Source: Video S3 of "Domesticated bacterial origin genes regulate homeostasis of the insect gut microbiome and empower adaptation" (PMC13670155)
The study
The authors examine genes of the leafhopper Recilia dorsalis that encode proteins of the cholesterol-dependent cytolysin (CDC) family, known from bacteria as pore-forming toxins, and test what the proteins do to membranes, cells and insects.

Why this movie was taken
It is part of an in vitro, cell-free test comparing leafhopper proteins with a bacterial CDC, pyolysin (PLO), on giant unilamellar vesicles (GUVs). Three panels, labelled left to right RDCDC3, PLO and RDCDC9, name the protein added. Green is rhodamine-PE in the vesicle membrane; magenta is FITC-dextran (10 kDa) in the surrounding solution, a dye that does not cross intact membrane and reports leakage. A white box marks one vesicle per panel. Confocal time-lapse; the printed clock (mm:ss) runs from -02:30 to 15:00. By the protocol, three images are taken 30 s apart, protein is added during a 60 s pause, then 15 min are filmed. Scale bar 10 µm. The cholesterol content (probably 10%, from the colour code) and protein dose are not stated for this movie.

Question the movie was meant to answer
Do the vesicles change after each protein is added, how, and how soon, and do the three panels differ?

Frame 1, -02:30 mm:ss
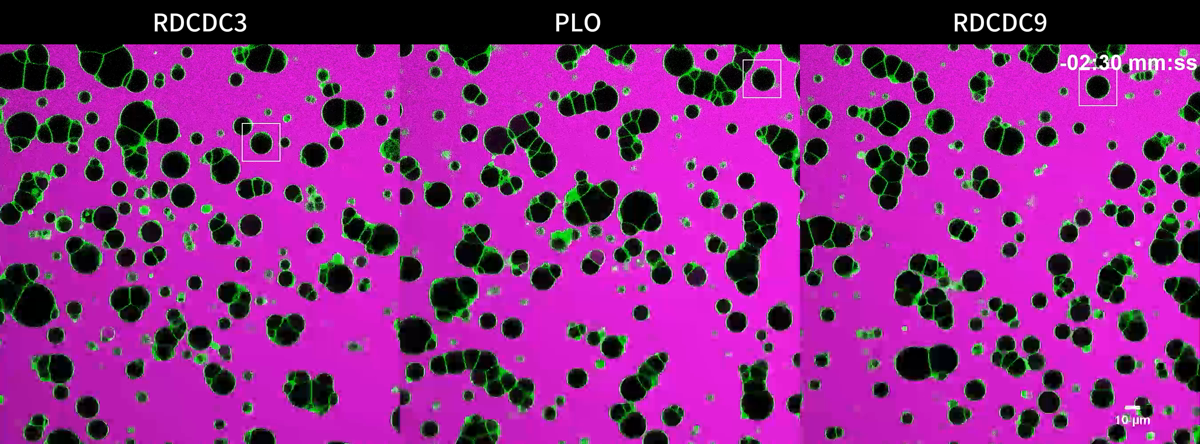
The system is a set of giant vesicles, each a closed lipid bilayer containing cholesterol, with no cytoskeleton, receptors or repair machinery, so any response must come from protein acting on lipid. Rhodamine-PE marks the bilayer, and 10 kDa FITC-dextran in the surrounding solution tests whether it is sealed. Bacterial CDCs such as PLO are known to bind membrane cholesterol as monomers, assemble into arcs and rings, and insert a β-barrel pore roughly 25-30 nm wide. This dextran, only a few nanometres across, should pass easily through such a pore. The experiment asks whether RDCDC3 and RDCDC9 can also breach a bare membrane.

At -02:30, before any protein, nearly all vesicles in the three panels are intact: their interiors exclude dextran, including the boxed ones, and thin rhodamine-PE rims enclose them. Many adhere in clusters, with flattened contacts between neighbours, while small lipid-rich aggregates lie among them. A few vesicles, most clearly in the PLO panel, already contain some dextran. They were probably leaky from preparation or handling, and cannot count as protein effects. The panels therefore start from a comparable sealed state, and later filling must be judged against this low background and the remaining pre-addition frames.

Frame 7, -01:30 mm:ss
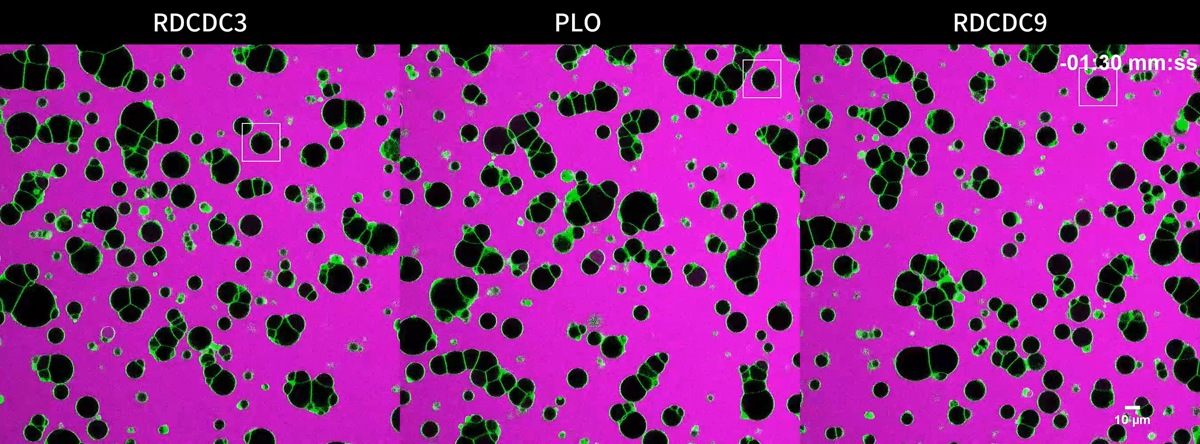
The vesicles hold their seal through the baseline. In all three panels, including the boxed ones, their lumens still exclude dextran and the rhodamine-PE rims stay continuous. The few partly filled vesicles in the PLO panel show no clear further filling over this minute. That fits defects that opened and resealed before filming better than persistent open leaks, although one minute is too short to rule out slow leakage.

What moves is loosely attached material: small lipid aggregates drift in and out of the optical section, while most large vesicles barely shift. In the RDCDC9 panel, one compact cluster of small vesicles takes on a looser arrangement, its members still dark inside. It probably rolled or partly came apart, so regrouping can occur without protein and is not by itself a sign of attack.

By the protocol, this should be the last image before protein addition, so neither spontaneous leakage nor imaging light has measurably breached the membranes so far.

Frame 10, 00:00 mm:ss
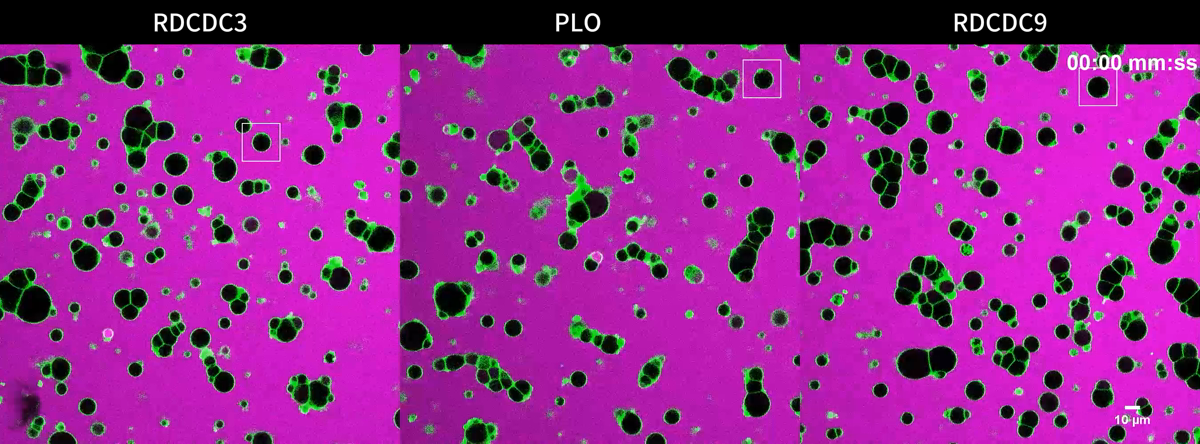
Most vesicles have kept their dextran seal through the addition step, but they have lost water. At 00:00 the boxed vesicle and most others in every panel still exclude dextran, so no protein has yet caused general leakage. Known CDCs must bind, diffuse and assemble before they insert, so a lag would be expected.

Vesicle profiles are about a quarter narrower in both the PLO and RDCDC3 panels, but only about a tenth narrower with RDCDC9. Lipid-rich patches increase, most with PLO, as expected if membrane left over from a smaller volume folds. The best evidence is trapped dextran: one partly filled PLO vesicle more than doubles its signal and now outshines the solution while its attached neighbour stays dark, and a previously filled RDCDC3 vesicle also brightens although the solution around it has not dimmed. Dilution outside cannot raise the signal inside; osmotic shrinkage can, probably because the added buffer was more concentrated. A focal shift may add to the smaller profiles and mottled rhodamine-PE discs, but would not concentrate dextran.

A large vesicle beside the central PLO cluster is gone from view, through flow or rupture. Early lipid remodelling by protein remains possible but is not needed.

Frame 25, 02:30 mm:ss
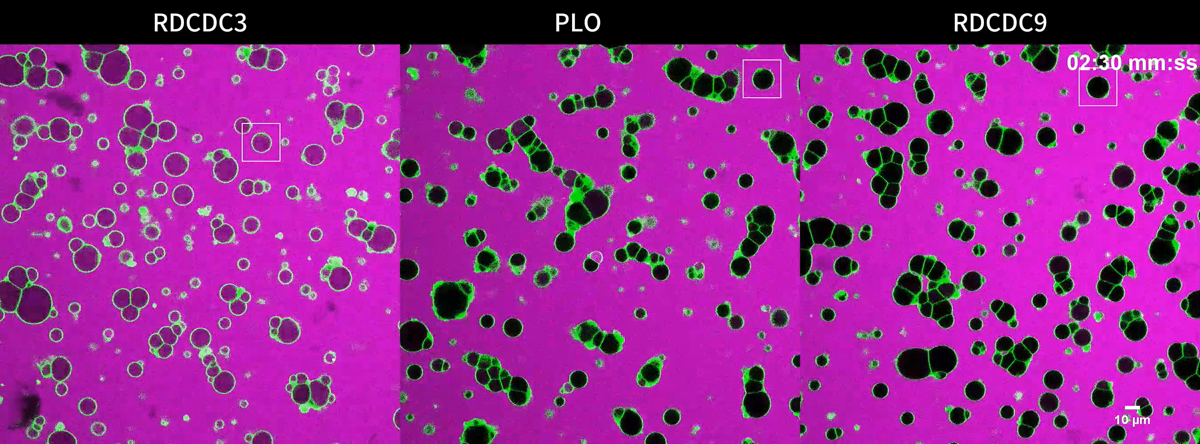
RDCDC3 is permeabilising the vesicles: dextran enters nearly all of them while their rhodamine-PE rims stay continuous. Lumens are faintly lighter by 00:30, reach about a third of the outside level by 01:00 and about 70% by 02:30. Entry without collapse fits stable pores wider than dextran (about 5 nm), though leakage alone cannot show pore structure. The boxed vesicle is typical; small vesicles lead and large ones lag only modestly. Near-synchronous onset suggests many openings per vesicle, assembled within about a minute. The vesicle that held concentrated dextran also falls to the outside level by 01:30, so dextran probably passes both ways.

PLO vesicles mostly remain sealed, with only a hint of dextran in a large vesicle of the central cluster. Their profiles widen again by about a tenth as the lipid patches smooth, so the earlier shrinkage is partly reversing. Two chains nevertheless each lose a member abruptly, by 00:30 and by 02:00; such losses precede general leakage, so osmotic or mechanical stress could explain them. PLO's lack of leakage is not yet a negative.

RDCDC9 vesicles stay almost all dark. One middle member of a trio lightens at 00:30 and is gone by 01:00, an isolated failure.

Shrinkage at addition did not predict leakage: PLO vesicles shrank as much as RDCDC3 vesicles, yet only the latter filled.

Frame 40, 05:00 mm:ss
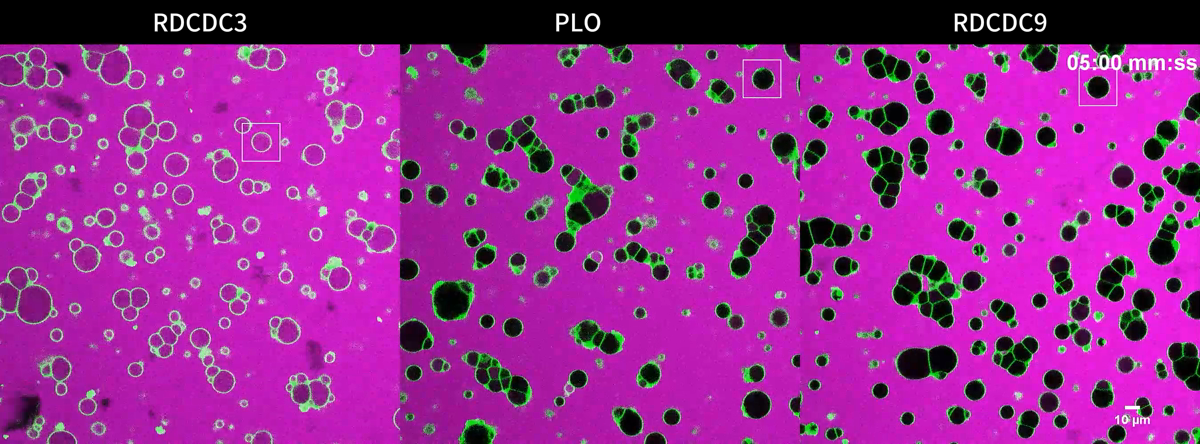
RDCDC3 pores stay open long enough for dextran to approach equilibrium across the membrane. By 05:00 the boxed vesicle and most others reach nearly nine-tenths of the outside level, while the largest still lag slightly. Filling slows as the gradient runs down, and the rhodamine-PE rims persist, so the bilayers leak without dissolving. Persistent pores, or pores that keep forming, explain this better than one brief tear that reseals.

PLO is beginning to act across its panel, but weakly. Nearly half of the vesicles that were sealed at 00:00 now show a slight rise, most clearly the large vesicle of the central cluster and other clustered ones; only about a quarter of the population exceeds a fifth of the outside level, and the boxed vesicle stays sealed. Such unevenness would fit sparse, chance pore assembly, probably limited by cholesterol or dose. PLO vesicles are also being lost: a chain near the box breaks up abruptly by 03:00, and the middle member of a stack vanishes by 04:30 while its neighbours stay dark. Rupture fits sudden loss, but detachment and rolling remain possible.

Most RDCDC9 vesicles remain sealed. A small minority take up a little dextran, the haziest reaching about a quarter of the outside level beside neighbours that stay black. A sealed vesicle arriving beside one cluster has simply drifted in.

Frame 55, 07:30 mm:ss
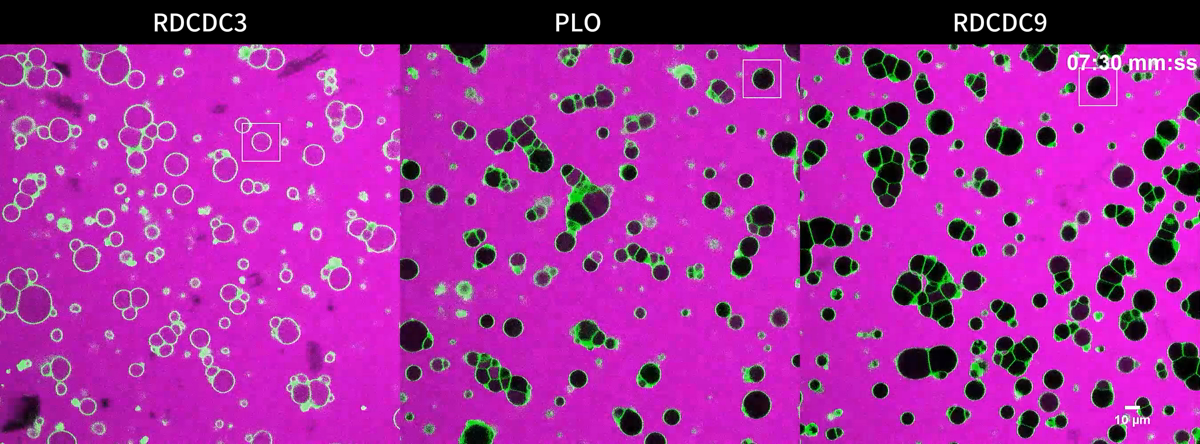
PLO is slowly permeabilising more vesicles, and some are failing outright. About four-fifths of those sealed at 00:00 have now begun to fill. Dextran deepens in the large vesicle of the central cluster and rises in several members of the chain beside it, while adjoining vesicles stay much darker across a shared wall. Each compartment therefore seems to leak on its own schedule, which fits few, stochastic pores. The boxed vesicle begins to admit dextran only around 07:00 and still largely excludes it.

Two large PLO vesicles are lost abruptly. One near the box, already slightly filled at 05:00, is replaced by 05:30 by a hazy spray of rhodamine-PE on its small neighbour. The other, lipid-coated, stays dark until 07:00 and by 07:30 leaves only similar remnants. Those remnants favour sudden rupture over drift, and the two show that rupture can follow partial leakage or come without it. PLO-induced stress is one explanation; mechanical or spontaneous bursting remains possible.

RDCDC3 vesicles remain filled with continuous rims, but their profiles are narrowing slightly. The surrounding dextran also brightens in the RDCDC3 and PLO panels, probably through continued mixing, so filling must be judged against it. Most RDCDC9 vesicles, including the boxed one, stay sealed, while about a tenth now exceed a fifth of the outside level.

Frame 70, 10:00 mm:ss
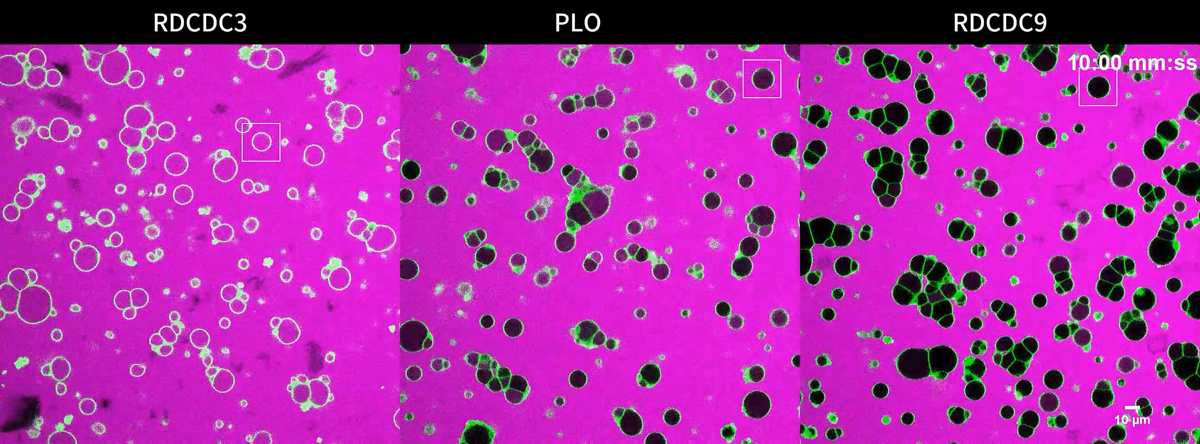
PLO leakage now reaches nearly all vesicles in its panel, though slowly and unevenly. In the chain beside the central cluster, the large end vesicle stays dark until about 07:30 and takes up dextran from about 08:00. The central cluster's dark member and many isolated vesicles follow, and the boxed vesicle reaches about 30% of the outside level. Many RDCDC9 lumens stay black against equally bright solution, so haze alone is an unlikely cause. PLO is active here, but much later than RDCDC3. By rough estimate, one full-size CDC pore would need minutes to fill a 10 µm vesicle, so slow filling fits one or a few pores; smaller or transient openings remain possible.

Most PLO rims survive. Small members of a short chain give way to a rhodamine-PE smear by about 09:30, probably local collapse, while a small vesicle merely detaches from the larger chain.

RDCDC3 vesicles remain filled with continuous rims, yet keep narrowing: the boxed one has gone from about 13.3 to 12.3 µm across since 01:00. Slow loss of membrane lipid, or sagging of leaky vesicles, could do this.

Most RDCDC9 vesicles remain sealed, but a minority keep filling very slowly; about one in five of those initially sealed now show a small rise, and a few reach a third of the outside level.

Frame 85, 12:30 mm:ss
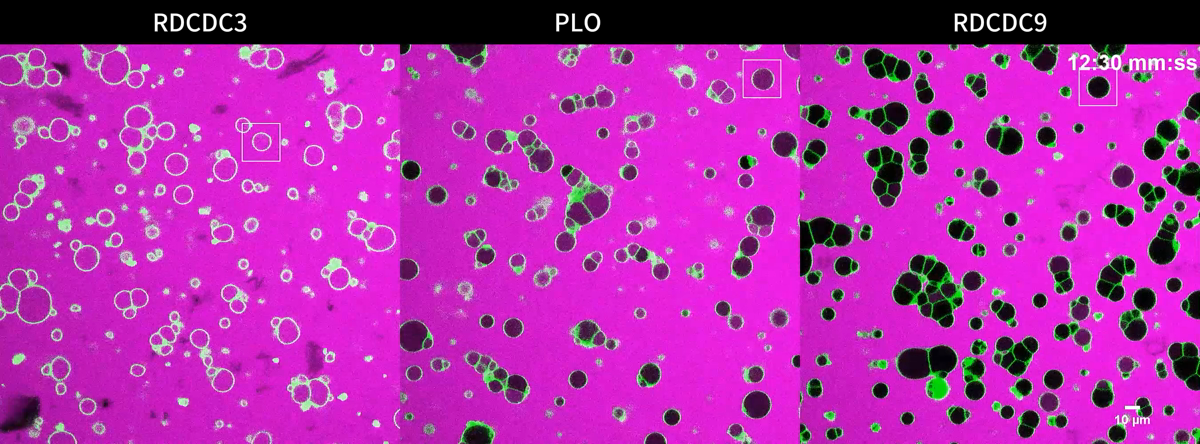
PLO keeps letting dextran into its vesicles, but still far more slowly than RDCDC3 did. The boxed vesicle has risen to about half the outside level, and the darker member of the central cluster is catching up with its large neighbour. A few vesicles stay much darker than those attached to them, so entry still depends on each membrane's own openings. A nearly black vesicle that drifts in around 12:00 shows that some remain sealed, and that haze does not explain the signal in the others.

Two more PLO vesicles are lost. One isolated, partly filled vesicle is replaced by 10:30 with a smaller ring near the outside dextran level, which is gone by 11:00, leaving only faint lipid. It probably burst, briefly resealed while losing membrane, then collapsed, though movement out of focus is possible. A larger one crumples at 12:00 and by 12:30 leaves a hazy lipid remnant around its small neighbour. Most PLO vesicles still leak with their rims intact.

RDCDC3 vesicles remain filled with continuous rims while their profiles go on narrowing. Most RDCDC9 vesicles, boxed one included, stay largely sealed, even where a bright lipid aggregate arrives beside a large pair; a scattered minority fill slowly, a few to about 40% of the outside level.

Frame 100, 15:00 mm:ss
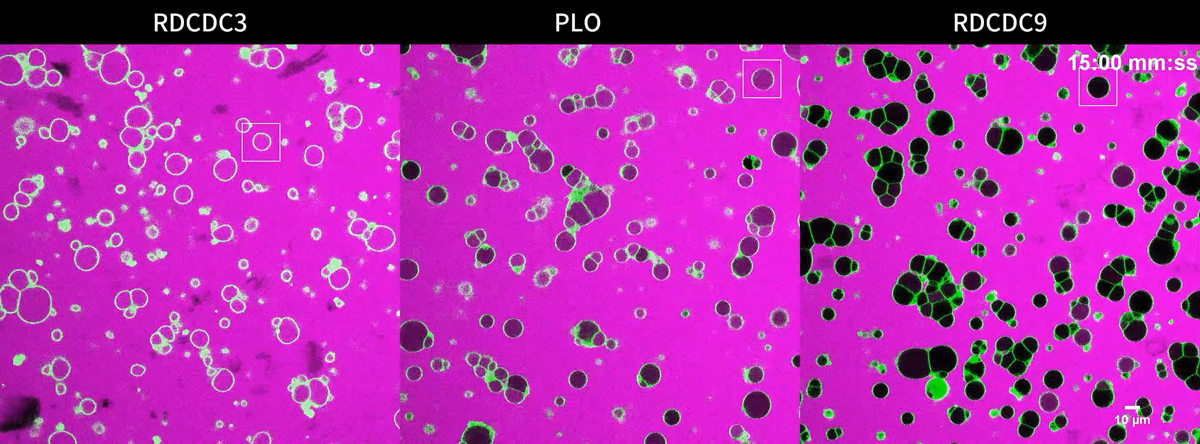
PLO is still letting dextran in at the end, without reaching equilibrium. The boxed vesicle fills to about two-thirds of the outside level and the two large members of the central cluster become nearly alike, yet most lumens stay below equilibrium, and no clear new collapse occurs. The cluster's small tip vesicle remains almost black beside a filled neighbour, as does the lipid-capped vesicle that drifted in around 12:00. Small size therefore does not guarantee fast filling: a vesicle must first acquire an opening, which supports sparse, chance pore formation.

RDCDC3 vesicles are near equilibrium with continuous rims, but their membranes are not unchanged. The boxed one has narrowed to about 11.3 µm, some 15% below its width at 01:00, whereas the PLO and RDCDC9 boxed vesicles hold their size. Continuing lipid loss fits, though sagging or a focal effect cannot be excluded.

Most RDCDC9 vesicles, boxed one included, still exclude nearly all dextran. About a third of those initially sealed show some rise, usually small, and a few are nearly half filled beside black neighbours, so this is real but slow leakage in a minority. Weak protein action or background leakage could cause it.

Under these conditions, RDCDC3 permeabilises within minutes, PLO slowly and unevenly, and RDCDC9 at most weakly. RDCDC9 might bind, assemble or insert poorly, or need another lipid, dose or partner; leakage cannot distinguish these. With doses unstated, the speeds do not rank intrinsic potency.

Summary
The vesicles are bare cholesterol-containing bilayers, so dextran entry reports openings made in lipid without any cellular help. Before protein (-02:30 to -01:30) nearly all were sealed, and most remained so at 00:00. Addition itself shrank the vesicles, by about a quarter in width with RDCDC3 and PLO and a tenth with RDCDC9; trapped dextran grew more concentrated, so this was probably osmotic.

RDCDC3 then permeabilised almost the whole population. Lumens were faintly lighter by 00:30, clearly filling by 01:00 and near nine-tenths of the outside level by 05:00, with the largest lagging slightly. Rhodamine-PE rims persisted to 15:00, which fits lasting or repeatedly forming pores rather than dissolution, but the vesicles slowly narrowed. The pores themselves are not resolved.

PLO acted slowly and unevenly. Nearly half of its sealed vesicles showed a slight rise by 05:00 and nearly all by 10:00, yet most lumens were still below equilibrium at 15:00 and a few stayed almost black. This fits sparse, chance pore formation. Several PLO vesicles were lost, some clearly leaving lipid remnants.

Most RDCDC9 vesicles stayed sealed, but a minority filled very slowly, a few to nearly half the outside level.

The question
The panels differ clearly. RDCDC3 vesicles leak within about a minute and nearly equilibrate by 05:00, without collapsing. PLO vesicles fill partially over many minutes; the boxed one begins around 07:00 and reaches about 30% of the outside level at 10:00 and two-thirds at 15:00. The boxed RDCDC9 vesicle and most of its neighbours exclude nearly all dextran through 15:00; about one in six of that panel ends above a fifth of the outside level. The 00:00, 05:00, 10:00 and 15:00 frames show this against the -02:30 baseline.

The movie answers whether, how soon and how differently they leak, but only partly how. It does not show binding, pore structure or pore size. Unstated doses, one field per protein and no protein-free panel prevent ranking potency, or deciding whether the slow RDCDC9 leakage is weak activity or background. In the study's companion cholesterol-free movie, about a tenth of vesicles given any of three leafhopper proteins also rise slightly, so some background leakage is likely.

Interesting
First, RDCDC3 outpaces PLO on what are probably 10% cholesterol membranes. Perfringolysin O usually needs more than 30 mol% cholesterol to bind phosphatidylcholine liposomes (PMC5744101), and listeriolysin O rarely forms pores at 10% (PMC4841516). In the companion movie RDCDC3 fills 10% vesicles but leaves most cholesterol-free ones sealed, so it seems to need cholesterol, with an unusually low threshold. Confidence in the comparison with PLO is low without doses. Matched protein titrations across finer cholesterol steps would test this.

Second, PLO vesicles sharing a wall fill independently, and a small tip vesicle stayed almost black beside a filled neighbour at 15:00. Pores may be few per vesicle, or adhesion zones may exclude protein. I am confident of the unevenness, less so of its cause. Labelled PLO, single-vesicle filling curves and dye added late, to check whether openings persist, would help.

Third, the membranes fail differently. About nine of 67 followed PLO vesicles vanished abruptly, from 00:30 onward and with lipid remnants around 05:30, 07:30 and 12:30, against none of 88 with RDCDC3 and one of 116 with RDCDC9. RDCDC3 vesicles instead narrowed by about 15% while staying whole, as companion RDCDC3 vesicles also appear to do. Listeriolysin O is known to remove membrane progressively and to reduce the number of large vesicles (PMC4841516), so PLO may break stressed membranes suddenly and RDCDC3 shed lipid gradually. Confidence is low because early PLO losses precede leakage and addition shrank the vesicles. Matched-osmolarity buffer controls, three-dimensional imaging and AFM could decide.

